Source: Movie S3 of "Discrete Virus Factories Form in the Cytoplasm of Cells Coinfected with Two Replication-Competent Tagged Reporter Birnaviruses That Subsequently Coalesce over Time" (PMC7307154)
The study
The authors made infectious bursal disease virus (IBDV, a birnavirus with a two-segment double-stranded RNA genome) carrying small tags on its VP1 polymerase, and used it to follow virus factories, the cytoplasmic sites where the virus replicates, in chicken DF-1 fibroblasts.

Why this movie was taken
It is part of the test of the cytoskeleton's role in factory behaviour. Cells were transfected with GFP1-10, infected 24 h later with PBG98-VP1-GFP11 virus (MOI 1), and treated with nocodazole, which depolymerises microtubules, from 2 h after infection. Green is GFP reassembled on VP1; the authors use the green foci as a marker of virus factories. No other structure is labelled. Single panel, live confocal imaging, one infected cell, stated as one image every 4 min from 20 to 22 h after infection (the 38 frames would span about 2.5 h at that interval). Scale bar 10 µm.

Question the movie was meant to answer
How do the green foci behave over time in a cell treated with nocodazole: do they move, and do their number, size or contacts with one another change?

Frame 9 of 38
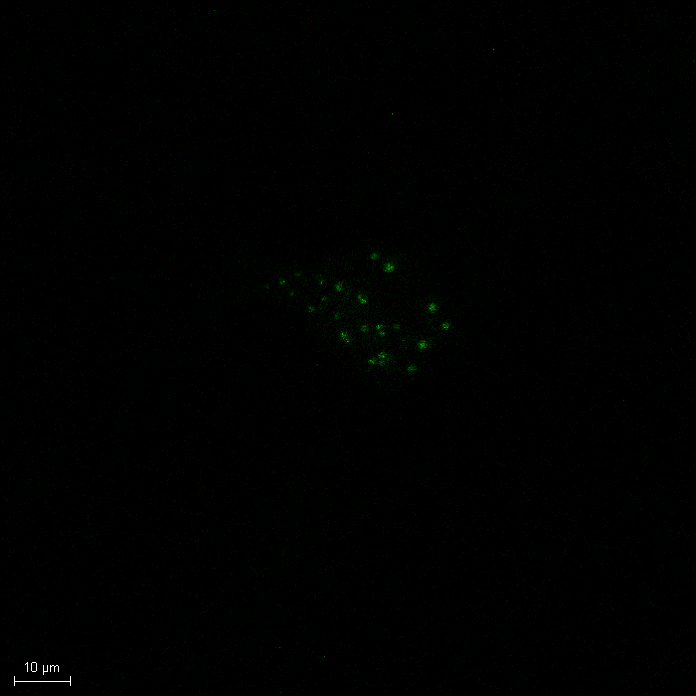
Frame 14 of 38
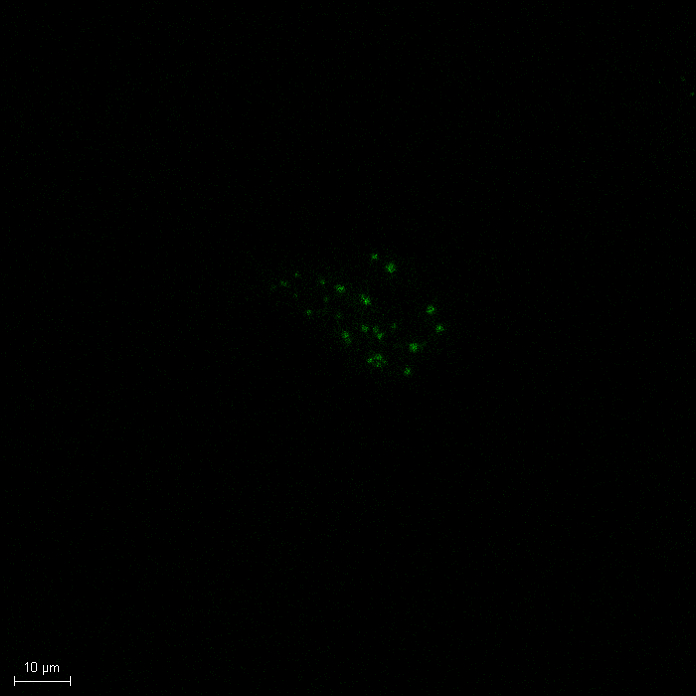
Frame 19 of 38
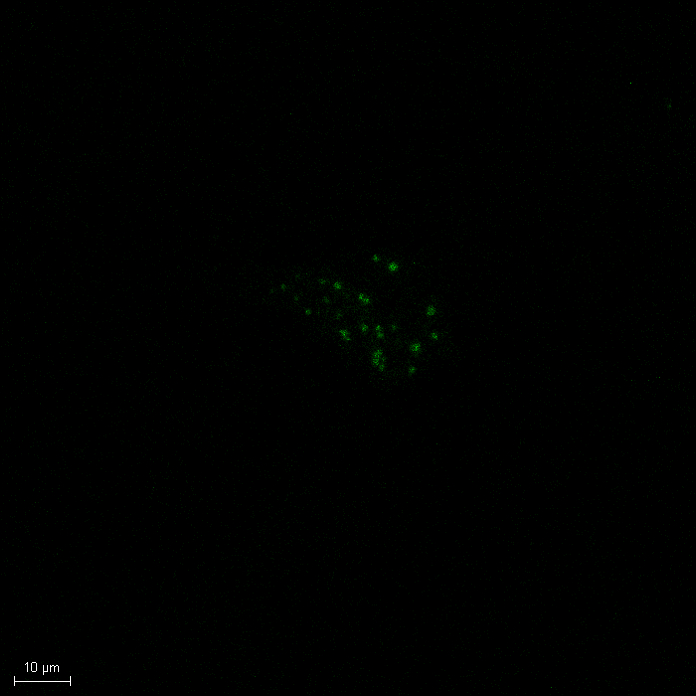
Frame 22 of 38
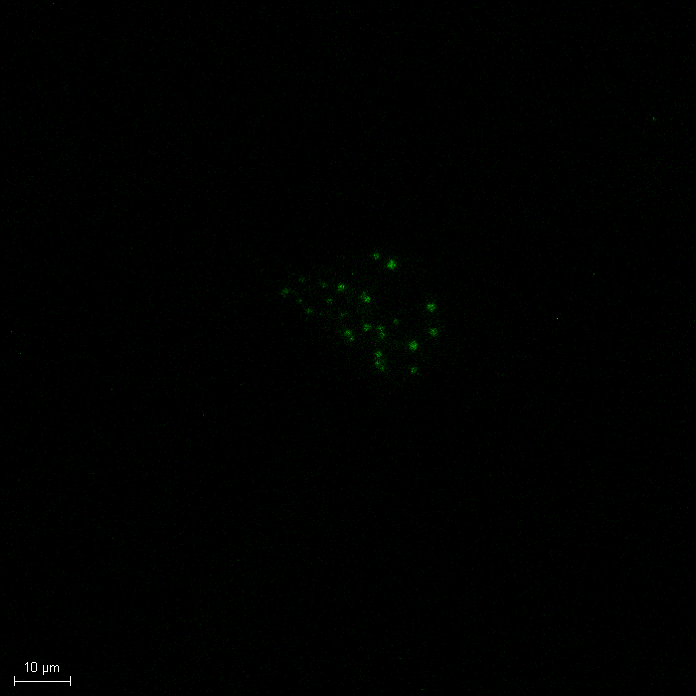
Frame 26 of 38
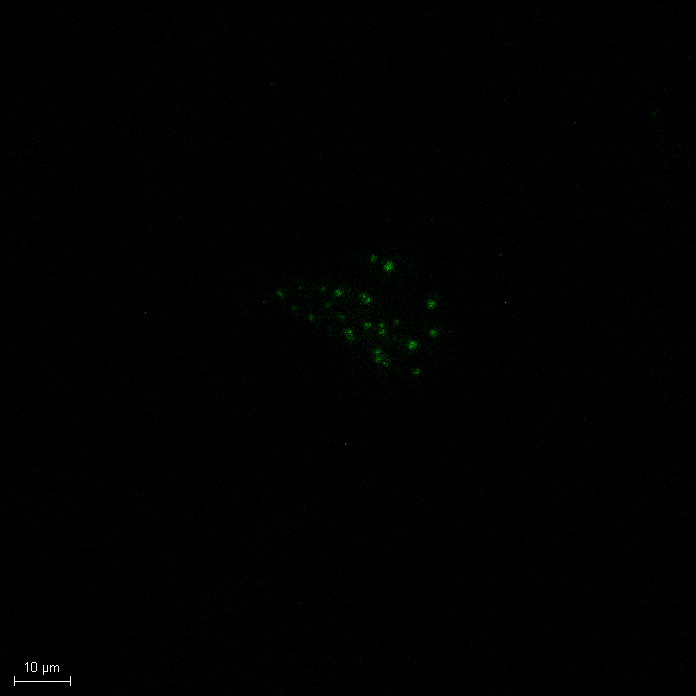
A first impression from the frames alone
Factories stay in contact for over an hour, rearrange and still do not round into one body. Frames: the group gathers, stretches into a column, tightens, loosens and forms a slanting chain, and it still shows about three uneven VP1-GFP peaks at the end. Established work cited in the notes: factories in untreated cells exchange VP1 within about two minutes and lack an enclosing membrane. Fluid bodies about 1 µm across would normally relax much faster than this. Inference: a surface layer, trapped cytoplasm or membrane, age-dependent hardening, or different depths prevents fusion.

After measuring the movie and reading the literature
Clustered virus factories stay separate for two hours
In one filmed cell whose microtubules were removed, one group of three or four virus factories stays crowded together and changes shape for about two hours without becoming one body; the source paper already pictures this group and calls it a series of brief fusions.

First, what is missing. The claim needs depth-resolved images to show that the factories touch, a bleaching test for exchange, a second nocodazole cell and an untreated cell of the same age. None is available. Everything below rests on one group in one cell.

IBDV factories behave as liquid-like bodies and are expected to merge when they meet. The first reader noticed a group that seemed to stay in contact for over an hour without becoming one body. The group is real. It begins as three lobes, is joined by another at about frame 8, and then goes from a diamond to a column to a slanting cluster. From frame 9 to 38, about 116 min, it is more than one body in 30 of 30 frames. Whether it holds three or four is unsettled: fits against composites of real foci favour four in 21 of 38 frames, while peak counting mostly gives three.

Contact is not shown. Neighbour centres lie about 1.2 µm apart, close to the apparent body width, in the 21 frames that could be fitted well; nine frames could not, and some of those gave overlapping positions. Valleys between members are sometimes very shallow. The recordings were 10-slice stacks, so the movie may be a projection and bodies at different depths remain possible.

The argument that fluid bodies must relax much faster is weakened but not overturned. One measured fusion in the untreated 16-18 h cell took roughly 45-55 min from meeting to a round body; other mergers there look quicker. A second pair in that cell stays close and unmerged for all 38 frames, but further apart than one body width. The other two movies show a few misshapen bodies only. A flat focus count in the nocodazole cell proves little, because a similar count did not fall in the untreated cell either.

The source paper boxes this same group in Fig 7A, reports seven transient fusions and says the foci did not grow. Even in the panels it marks as single, one body is rejected and the area matches panels marked separate. What is left as new is that correction of a description. The nearest other opened work is rotavirus, whose factories cluster before merging and stay numerous in nocodazole.

Committed view: slow or arrested merging in a side-by-side cluster, about 60%; overlaid depths, about 25%. The cause (hardening, membrane, cytoskeleton or drug) is untested.

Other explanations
1. Bodies at different depths, overlaid in a projection (about 25%). FOR: Methods say 10-slice stacks, so the movie may be a projection; some fits put centres nearly on top of each other. AGAINST: spacing at least 1.1 µm in 21 usable frames although 0.7-0.9 µm is resolvable, and the group keeps together. Not excluded.
2. True fusion and splitting, as the source paper says (about 10% for the whole group; partial merging of two members more likely). FOR: 4 min gaps, shallow valleys, two-peak frames. AGAINST: in the four panels the authors mark with a single arrow at the group (frames 11, 16, 19, 23) one body is rejected (gain 305, 209, 284, 375), and half-maximum area is 4.1-4.7 µm² against 3.4-5.1 in panels marked separate (frames 13, 17, 24).
3. Age-hardened factories, as a cause inside the leading reading (about 25%). FOR: irregular largest bodies in S2 and S4; rotavirus factories lose fluidity late. AGAINST: rapid IBDV bleaching recovery and dissolution, tested only at 16 h and, for bleaching, inside one factory.
4. Membrane between members, as a cause (about 20%). FOR: review places factories near endosome or Golgi membrane, even after nocodazole. AGAINST: nothing labelled here.
5. A nocodazole block of merger (about 15%). FOR: the paper reports five fusions in untreated S1 and only transient ones here. AGAINST: the paper calls four of five fusions in untreated S2 transient too, and S1 holds an unmerged pair.
6. One body with speckle (under 3%): rejected by fits and by the fused S1 body as positive control (window sizes differ, so gains are only roughly comparable).

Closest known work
Nearest, opened: PMC7307154 (source): same group, same failure to coalesce. What is left as new is only a measurement: one body is rejected even in the panels marked single. PMC8941928 (passages opened): IBDV factories recover 25 to 87% in 146 s, dissolve in hexanediol, are not membrane bound; 16 h, inside a factory, no neighbouring groups tested. PMC3479128 (passages opened): rotavirus clusters before fusing, 4-8 h from first appearance to merger (not pure contact time), numbers stay high in nocodazole. PMC8561643 (passages opened): rotavirus factories less fluid and less spherical late. PMC10218678, PMC11125917 (passages opened): reviews of cytoskeleton and factory coalescence. PMC12893007 (passages opened): IBDV-like puncta made by transfection fuse on rapid timescales, which goes against generally slow merging; qualitative. PMC8924231 (passages opened): simulations where hardening during fusion leaves non-round bodies. PMC11788481 (abstract opening only): condensates that never merge into one droplet.

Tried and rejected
Single body with speckle; bleaching, saturation and whole-cell drift; a fifth body (noise). Exactly three or exactly four members: left open, measurements disagree. Flat focus count as proof of no fusion: withdrawn, it failed in S1. S2 and S4 as full repeats: withdrawn, shape only. Spacing floor on all frames: not obtained, 9 of 30 frames unusable. Literature searches for touching but unfused viral factories: no direct match among titles and openings.

